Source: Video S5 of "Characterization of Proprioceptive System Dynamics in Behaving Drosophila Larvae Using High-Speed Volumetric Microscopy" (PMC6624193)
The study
The authors use high-speed 3D SCAPE microscopy to follow the position, shape and calcium activity of multidendritic proprioceptive neurons in moving Drosophila larvae.

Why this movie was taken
It compares proprioceptor types in second-instar larvae crawling forward in a narrow water-filled channel. Neurons carry GCaMP6f (brighter when calcium rises) and tdTomato (static reference). Three stacked panels: tdTomato (grey), GCaMP6f (grey), merge (tdTomato magenta, GCaMP6f green). Three sections: (1) dorsal side, class I neurons ddaD and ddaE (410-Gal4); (2) dorsal cluster including dbd and dmd1 (GMR10D05-Gal4); (3) ventral side, vbd (1129-Gal4). The file was matched to Video S5 from its order and labels; the middle section is inferred from the text. Images are projections of volumes taken at about 10 per second. The printed clock (seconds) appears to restart in each section. Posterior is left in the matching figures; scale bar length is not stated for the movie (100 µm in similar figure panels).

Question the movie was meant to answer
Does calcium in each proprioceptor type change as its segment changes shape during crawling, and if so, when?

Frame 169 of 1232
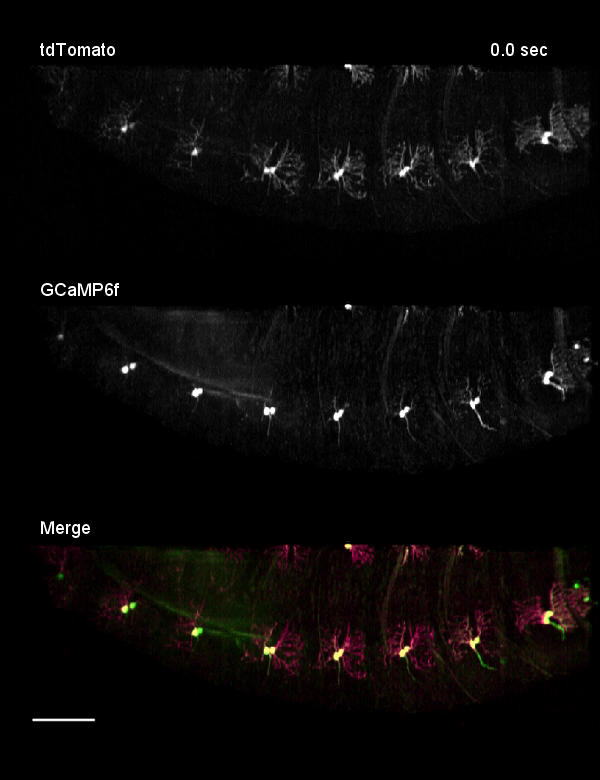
This second-instar larva carries a repeating set of body-position sensors, with a pair of class I neurons, ddaD and ddaE, beneath the dorsal epidermis of each hemisegment. Their dendrites spread in combs, ddaD's toward the head and ddaE's toward the tail, and their axons run ventrally to the nerve cord. In forward crawling, a wave of muscle contraction normally travels from tail to head, shortening and re-extending each segment in turn. Bending or stretching of the dendrites is thought to open mechanosensitive channels, letting the neurons report the wave's progress to motor circuits. The experiment asks whether calcium rises in these neurons as their segment deforms, and at what phase. tdTomato gives the reference: a GCaMP6f rise without a matching tdTomato rise suggests calcium, not movement or crowding.

At time zero the mid-body clusters are fairly evenly spaced with open arbors, so no strong contraction is evident there. GCaMP6f fills the paired somata but leaves most dendrites dim, probably near resting calcium. In the two clusters nearest the head, a process, probably the axon, is GCaMP6f-rich, and the headmost arbor looks compact. That may be calcium from a wave reaching the front, but uneven expression or viewing angle could also explain it; one frame cannot decide.

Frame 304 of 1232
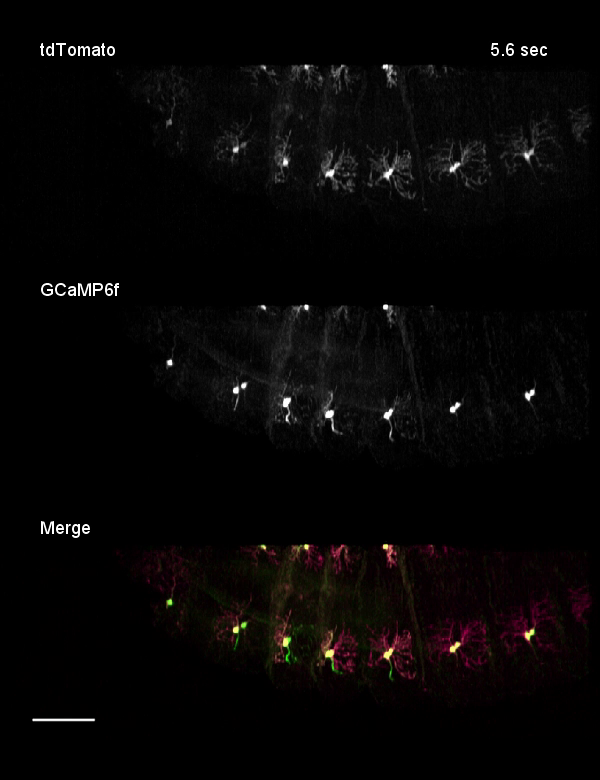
The larva completes one forward peristaltic wave in this interval and is partway through a second, and the class I neurons signal segment by segment as each wave passes. By 0.8 s the hindmost visible clusters are being pulled together; the compression reaches mid-body by 1.8 s and more anterior segments by 2.8 s, each interval between clusters shrinking by up to about 40% before it re-extends. The visible wall rests from about 3.5 to 4.8 s, and at 5.6 s the next wave is again at mid-body, giving a cycle of about 4 s.

GCaMP6f brightens in axons and some dendrites of the shortened segments, then fades over about a second as they lengthen; clusters ahead stay dim. Crowding of folded arbors brightens dendrites in both channels, but the axons gain GCaMP6f far beyond any tdTomato rise, which favours calcium entry. Folding of the dendrites probably opens mechanosensitive channels, with spiking then carrying calcium into the axon.

A diffuse internal glow, probably gut autofluorescence, slides forward just before each wave starts at the hind clusters, at 0–0.7 s and again from about 4.0 s, so the viscera lead the body wall.

The front-end brightness at time zero now looks like the end of an earlier wave, since it recurs at 3.7 s.

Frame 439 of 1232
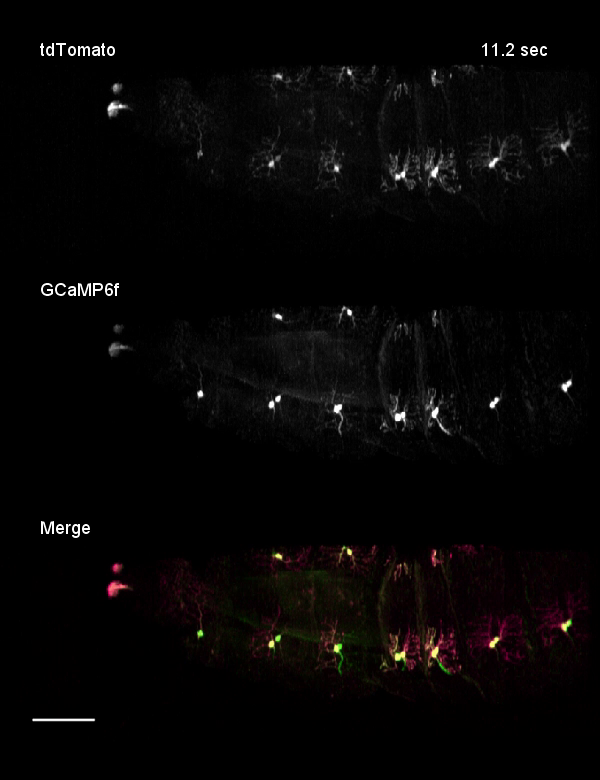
The second wave finishes at the head, the visible body wall rests while the viscera move on, and a third wave starts from the tail, again carrying the class I calcium signal with it. Shortening reaches more anterior segments by 6.6 s and the headmost visible clusters by about 7.2–7.5 s, where dendrites and axon become GCaMP6f-rich. From 7.5 to 9.3 s the clusters hold still and their arbors stay open and mostly dim. This rest is longer than the 1.3 s one after the first wave, so the cycle stretches from about 4 s to about 5 s. The tail tip then moves forward into view, the hind segments shorten from about 9.4 s, and by 11.2 s mid-body segments are compressed.

The rest is a useful control: from about 8 s the diffuse internal glow and the lengthwise streak between clusters slide forward by roughly a segment, yet axons mostly stay near baseline. Visceral sliding without wall shortening therefore does not visibly excite these cells. The shared movement also suggests that streak and glow are visceral, such as gut or trachea, rather than neuronal.

At 11.2 s the two closest clusters light up, the neighbour just behind keeps a bright axon while re-extending, and clusters ahead stay dim. Contralateral arbors fold and brighten in step, suggesting bilateral feedback on wave position.

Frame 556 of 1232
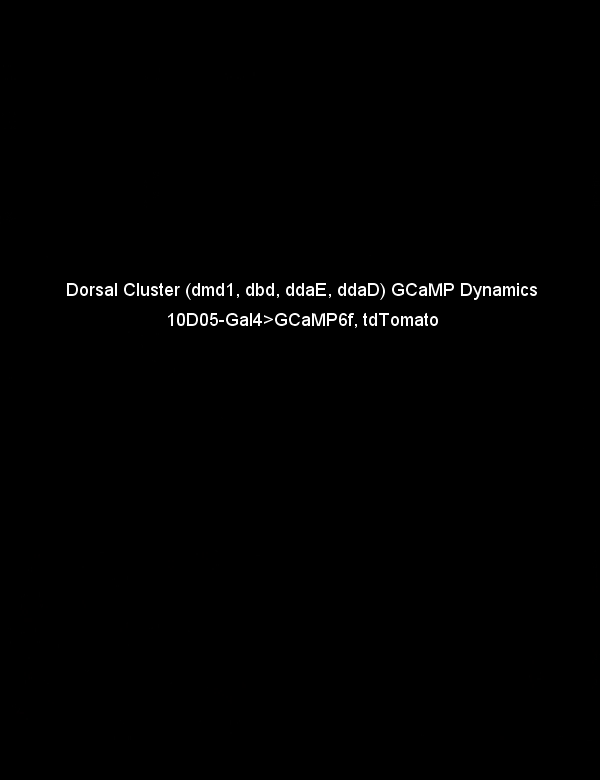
The third wave runs out at the head, the class I neurons fall back toward rest, and a fourth stride begins at the tail. Compression leaves mid-body and reaches the next segments forward by 12.1 s, where three successive clusters have GCaMP6f-rich axons; by 12.8 s only the headmost visible segments remain folded. Mid-body ddaD and ddaE, bright at 11.2 s, lose most of their dendritic signal as their arbors re-open, so calcium clears within about a second of re-extension. From 13.6 s most arbors are open and dim, although the frontmost axon stays modestly bright, so the quiet is not complete.

The internal glow and lengthwise streak slide forward from about 13–14 s past clusters that stay put, and the tail margin follows. By about 15.9 s the hindmost arbors start to fold and show more dendritic GCaMP6f, so the next wave is probably entering just as the recording stops. The visceral lead therefore precedes a fourth stride too.

The class I section ends here; no tissue is visible now. The title confirms that 10D05-Gal4 adds dbd and dmd1. Since dbd is a known stretch receptor, the next test is whether it fires in the opposite phase.

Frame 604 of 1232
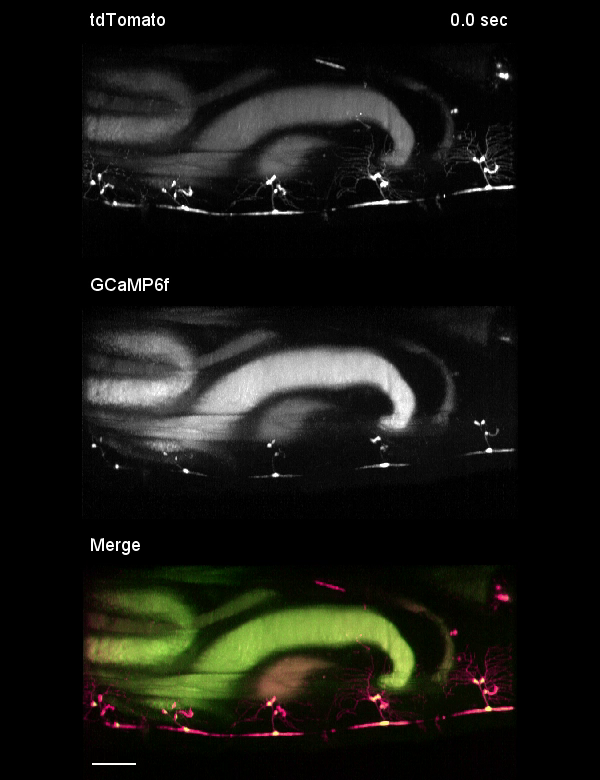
A second larva adds dbd to the picture, and its shape sets up the opposite prediction from class I. Each visible segment has one dbd, a spindle-shaped soma with a straight dendrite running forward and backward along the body axis, so lengthening of the segment should pull it taut. Beside it, the class I ddaD and ddaE spread branched arbors, clearest in tdTomato. Between that pair and dbd lies a third soma with a short, thick, hooked dendrite; as the driver is stated to label four cell types here, this is probably dmd1 by elimination.

At time zero the hind clusters are spaced more closely than those toward the head, probably because the tail segments are shortened. GCaMP6f fills the soma and dendrites of dbd in the longer segments, but in the hindmost segment little beyond the soma shows, although tdTomato still marks dendrites. That fits stretch-driven calcium, yet one frame cannot exclude differences in expression or depth. The class I dendrites are mostly dim.

The looped tubes are probably gut autofluorescence, which could contaminate GCaMP6f readings where they overlap the hind clusters.

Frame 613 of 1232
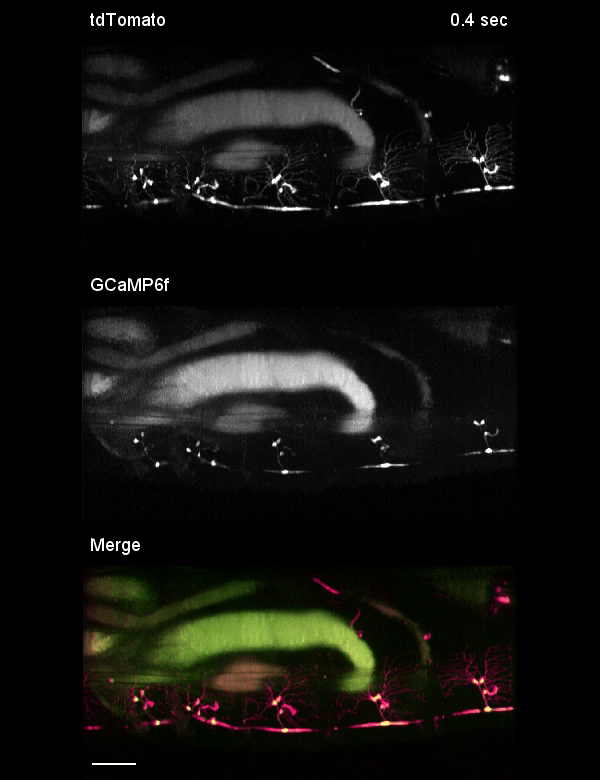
A forward contraction wave is now compressing the hind segments, and dbd there stays poor in dendritic calcium while it remains high ahead of the wave. Within 0.4 s the hindmost cluster is carried toward its neighbour, while the two clusters nearest the head barely move. In the second segment from the tail, dbd has only a thin GCaMP6f-positive dendrite although tdTomato there is bright, giving a ratio well under half that of the headmost dbds. That ratio was already low at time zero, so this interval shows a maintained low state rather than a clear further fall. Ahead of the wave, dbd keeps GCaMP6f-rich, straight dendrites, consistent with tonic activation by stretch; slackening probably lets its mechanosensitive channels close.

In the two hind clusters, processes between the class I somata and dbd become easier to see in GCaMP6f. These may include axons and the hooked dendrite of the probable dmd1, which swings outward as the wall shortens, so folding and exposure could explain the gain as well as calcium.

The gut slides tailward as the hind body wall moves forward, so the viscera are not rigidly coupled to it. Its glow also thins near the hind clusters, so some of that contrast gain may be optical.

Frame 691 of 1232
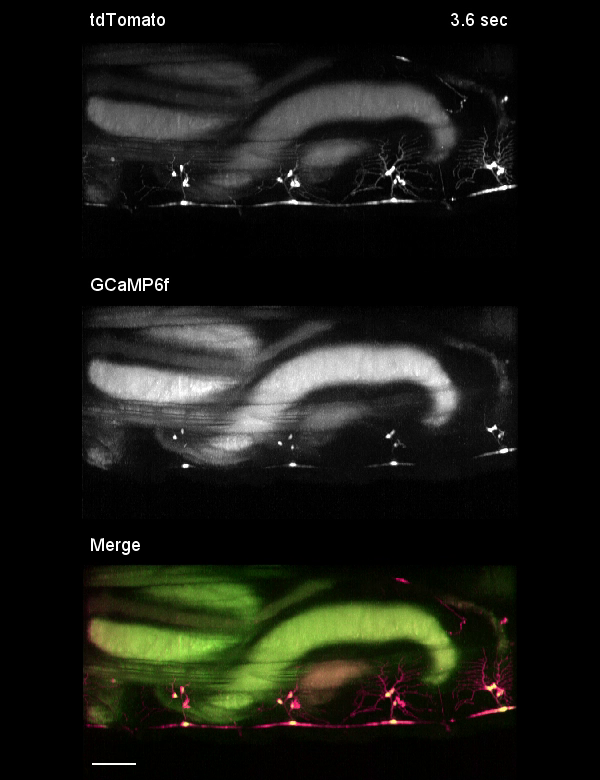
The contraction wave sweeps through the visible segments in under two seconds, and dbd and class I neurons trade activity as it passes. At 0.9 s the mid-body segments are shortest: dbd there shows a bright soma but only a stub of GCaMP6f-rich dendrite, while processes running between dbd and the class I cells stand out. By 1.5 s compression has moved forward and the mid-body dbd just behind it regains a longer, brighter dendrite as its segment re-extends, its GCaMP6f/tdTomato ratio roughly doubling between 1.1 and 2 s. This recovery in the same cell argues against expression or depth and supports stretch-driven calcium.

From 2.0 to 3.6 s the clusters barely move. dbd dendrites keep GCaMP6f and class I processes are mostly dim, so dbd appears to report sustained length, not just lengthening. The signal of a headward dbd sags by about half near 3.5 s, but its tdTomato falls by about 40% too, so most of that is probably tilt or depth rather than adaptation.

The probable dmd1 swings its hooked dendrite outward as the wave reaches it, but its GCaMP6f there shows no clear rise over tdTomato, so its response remains open.

Meanwhile, the gut slides forward past the stationary body wall. In other work, viscera advance with the tail before the wall wave, so a new stride is probably starting out of view.

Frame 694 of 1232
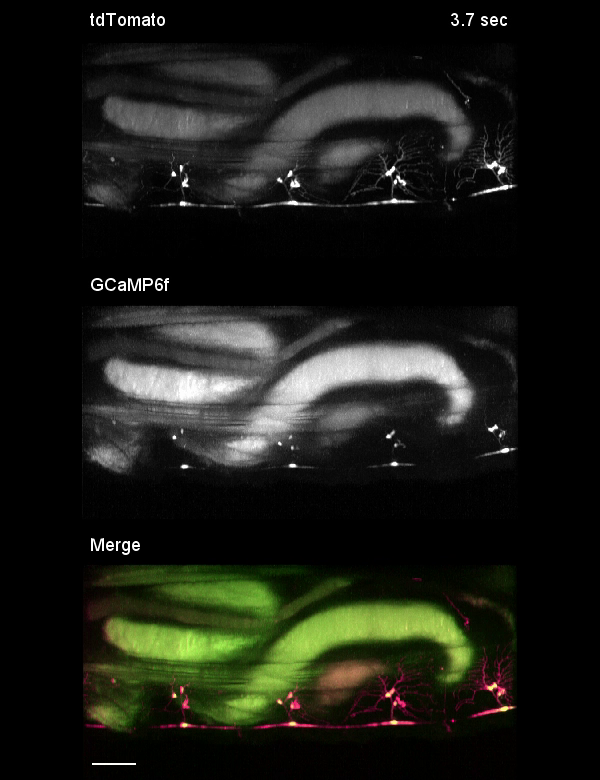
The gut lurches forward while the body wall stays still, so the viscera lead the next stride and the proprioceptors have not yet registered it. Within a single 0.1 s step, the gut loop, the tube behind it and the smaller tdTomato-rich organ inside the loop advance together by about a sixth of the spacing between clusters. Such a joint shift suggests one push or pull on the whole gut, probably from the tail contracting out of view, rather than local gut peristalsis. This strengthens the earlier visceral-lead reading, although the tail itself cannot be seen.

Each dbd keeps its position, its straight dendrite and its GCaMP6f level, and the class I dendrites stay dim. Gut sliding therefore does not visibly excite either type while segment length is unchanged, as expected if they sense body-wall deformation. One time step is short for GCaMP6f, however, so a small or delayed response could be missed.

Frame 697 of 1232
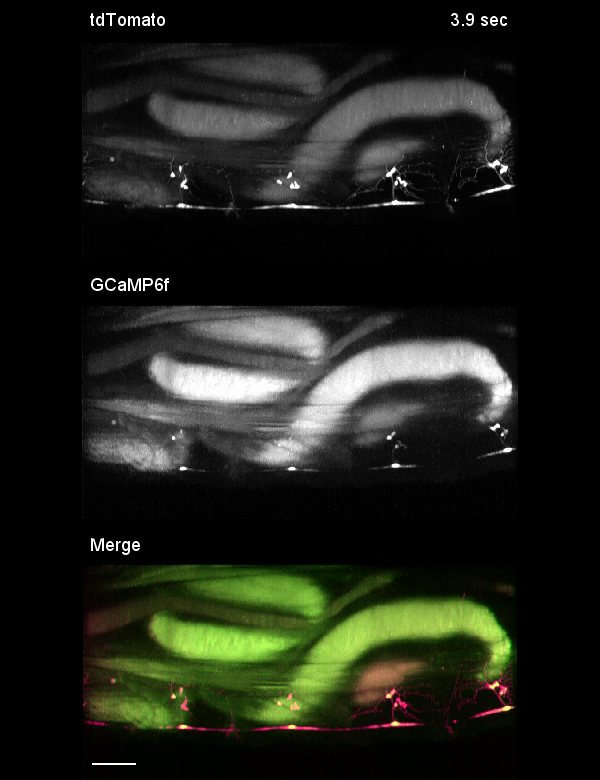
The viscera keep surging forward ahead of the body wall. In 0.2 s, the gut loop, the tube behind it and the smaller organ inside the loop advance together by roughly two-fifths of a segment, while the clusters barely move. Because the loop keeps much of its shape, this still looks like bulk transport through the body cavity, probably driven by the tail contracting out of view.

Each visible dbd retains its straight, GCaMP6f-rich dendrite, as expected while segment length holds, so this longer interval makes a fast calcium response to gut sliding less likely. The class I arbors in the two clusters nearest the head do look flatter in tdTomato, and a process becomes clearer between the two hind clusters. The wall may therefore be rolling or deforming around its circumference without shortening, although depth or projection could contribute. No matching GCaMP6f rise appears in those class I dendrites. In the second cluster from the tail, gut autofluorescence now masks the class I somata, so their calcium cannot be judged.

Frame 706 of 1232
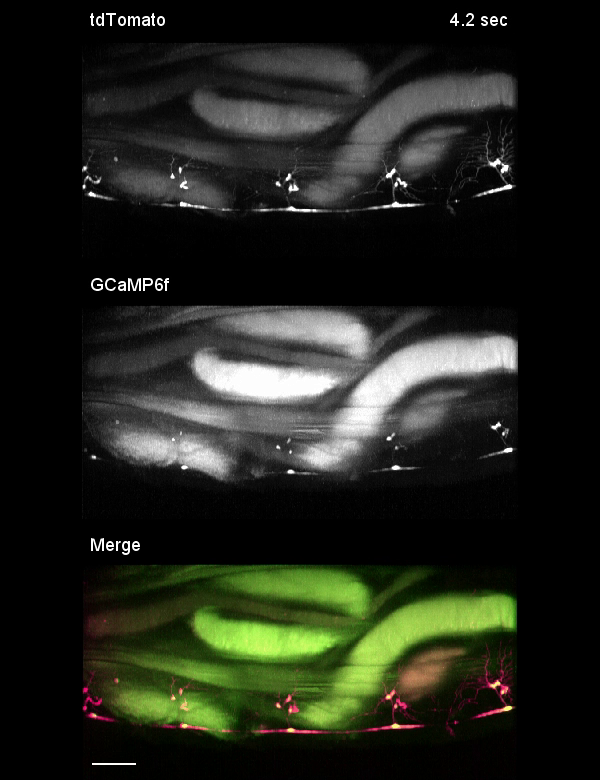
The next contraction wave now reaches the hind end of the visible body wall, several tenths of a second after the viscera began to move. A new dorsal cluster is carried in from the tail, closer to its neighbour than the clusters ahead are to each other, so that interval is probably shortening. The four other clusters stay almost fixed while the gut slides forward by another two-fifths of a segment, supporting a visceral lead.

The arriving dbd shows a small GCaMP6f-bright soma with little dendritic signal, as expected if its dendrite is slack, though it sits at the edge of view. The next dbd forward also seems to lose dendritic contrast, but gut glow overlaps it. The dbds toward the head keep bright dendrites. In the mid-body cluster, the receding gut uncovers class I somata that are only modestly bright, so no strong activation is evident.

The headmost arbor stands tall again once the gut loop passes, so its earlier flattening may reflect masking or local gut pressure rather than body rolling.

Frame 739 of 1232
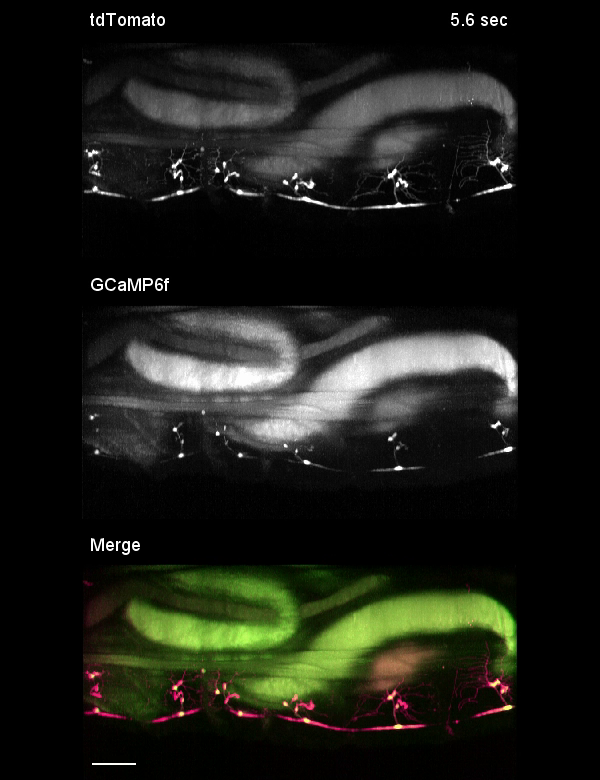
The contraction wave now travels through the hind half of the visible body wall. The two hindmost clusters of 4.2 s move forward by most of a segment and about half a segment respectively, the mid-body cluster follows only slightly, and the two headmost stay put. The intervals just behind mid-body shrink by over a third, while a newly entered tail cluster nearly stops and the space ahead of it widens, so re-extension has probably begun there.

In the shortened segments, dbd keeps little GCaMP6f beyond its soma, whereas dbd ahead keeps a bright dendrite. The rearmost dbd at 4.2 s now has a long, straight tdTomato-rich dendrite but weak GCaMP6f in it, suggesting that calcium recovery lags re-stretch. Processes joining folded class I cells gain GCaMP6f contrast even as gut glow leaves, supporting activation, although the reduced background also makes them easier to see.

The gut stalls, then slides tailward from about 5.0 s, repeating the earlier stride's lead-then-recoil pattern.

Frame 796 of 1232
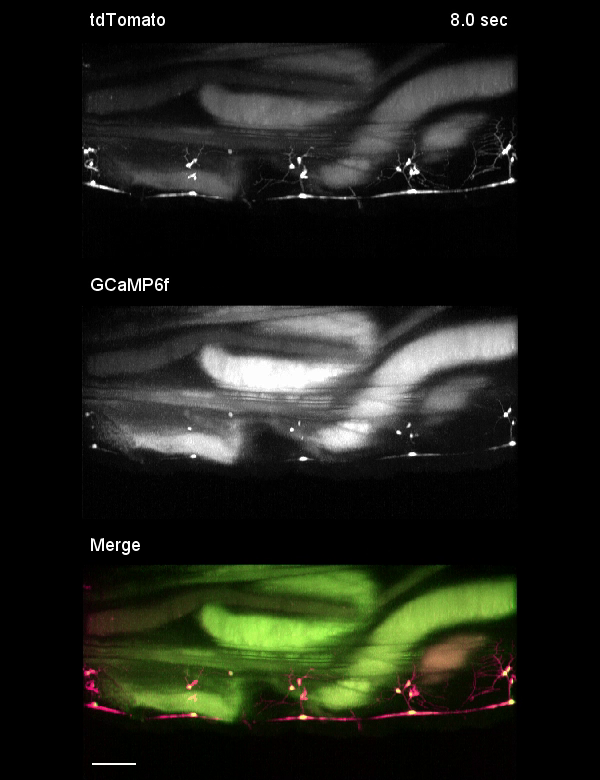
The second wave leaves through the head-end segments by about 7 s, after which the larva begins a third stride, again with its viscera. From 6.0 to 6.7 s shortening hands over from the mid-body intervals to the front ones, each re-extending in turn. By 7.2 s the spacing is even and the clusters stop. Within the shortened segments, class I processes are GCaMP6f-rich and dbd dendrites look stubby; once segments re-extend, mid-body dbd regains a long, bright dendrite and class I activity fades to modest somata.

By 8.0 s GCaMP6f looks thinner in several dbd dendrites at unchanged spacing, but this is not good evidence of calcium loss. In the brightest dendrite toward the head, GCaMP6f and tdTomato both fall by about a third, pointing to tilt or depth as the viscera press past; in the next dbd back, the surrounding gut glow triples. Gut glow also obscures the second hindmost cluster. The reading of dbd as a sustained length signal therefore stands, though not tested cleanly.

The gut front recoils until about 6.7 s, arching the loop, so it is not simply rigid cargo. It then creeps forward and surges over half a segment between 7.6 and 8.0 s, about 4 s after the previous surge.

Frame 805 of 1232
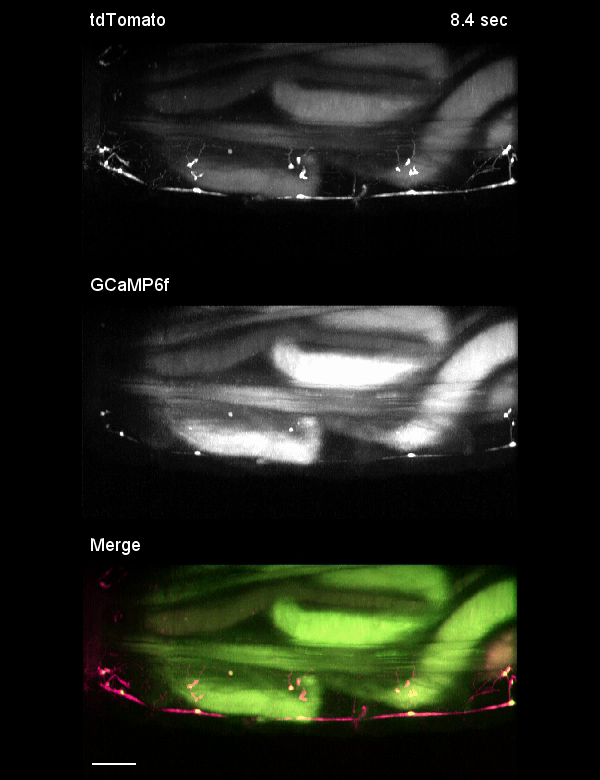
The third body-wall wave now reaches the hindmost visible segment, again trailing the viscera. The gut tubes move forward at a fairly steady pace, covering about two-thirds to three-quarters of a segment in 0.4 s. The hindmost cluster hardly moves until about 8.1 s, then advances by roughly a quarter of a segment. The next cluster barely shifts, so the interval between them shortens by about a quarter, while the clusters farther forward stay fixed. This third repeat makes visceral lead look like a regular part of the stride, probably driven by tail contraction out of view.

In the hindmost cluster, dbd has a bright soma but little GCaMP6f in a dendrite that tdTomato shows clearly. That fits slackening, although its dendritic signal was already thin at 8.0 s and the body wall there now tilts. Toward the head, dbd keeps a GCaMP6f-rich dendrite at unchanged length.

Gut glow now covers the mid-body dbd and neighbouring class I somata, so their apparent dimming cannot be read as calcium loss.

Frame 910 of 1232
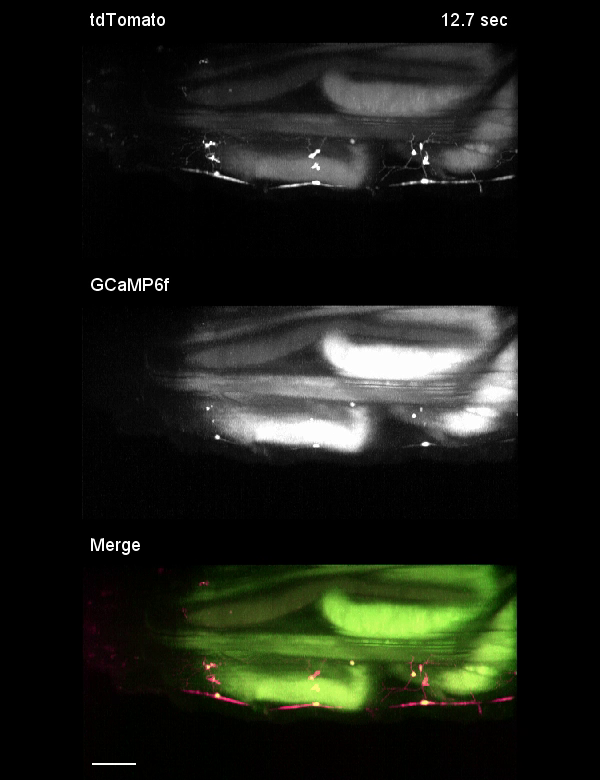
The third stride finishes and a fourth begins, again with the viscera leading. Shortening passes from the hind intervals at 9.1 s through mid-body at 9.9 s to the head-end intervals at 10.5 s. By 11.2 s spacing is even again, with each tracked cluster roughly where its forward neighbour had been. One wave thus advances the body wall by about one segment length.

In the shortened segments, dbd keeps little GCaMP6f beyond its soma, while class I cells show bright somata and processes. At 10.5 s the re-extended mid-body dbd has its bright dendrite back while class I cells in the compressed segments ahead remain bright, so the two types mark opposite sides of the wave.

The gut moves forward until about 9.1 s, recoils by 10.5 s, then surges about two-thirds of a segment between 12.0 and 12.7 s past stationary clusters. The headmost clear dbd loses dendritic GCaMP6f over this time. Until 12.2 s the fall, about 40%, is accompanied by a tdTomato drop of about a quarter; after that, gut glow two to three times the earlier background covers the dendrite. A modest calcium fall is possible, but tilt, depth and glare prevent a firm reading.

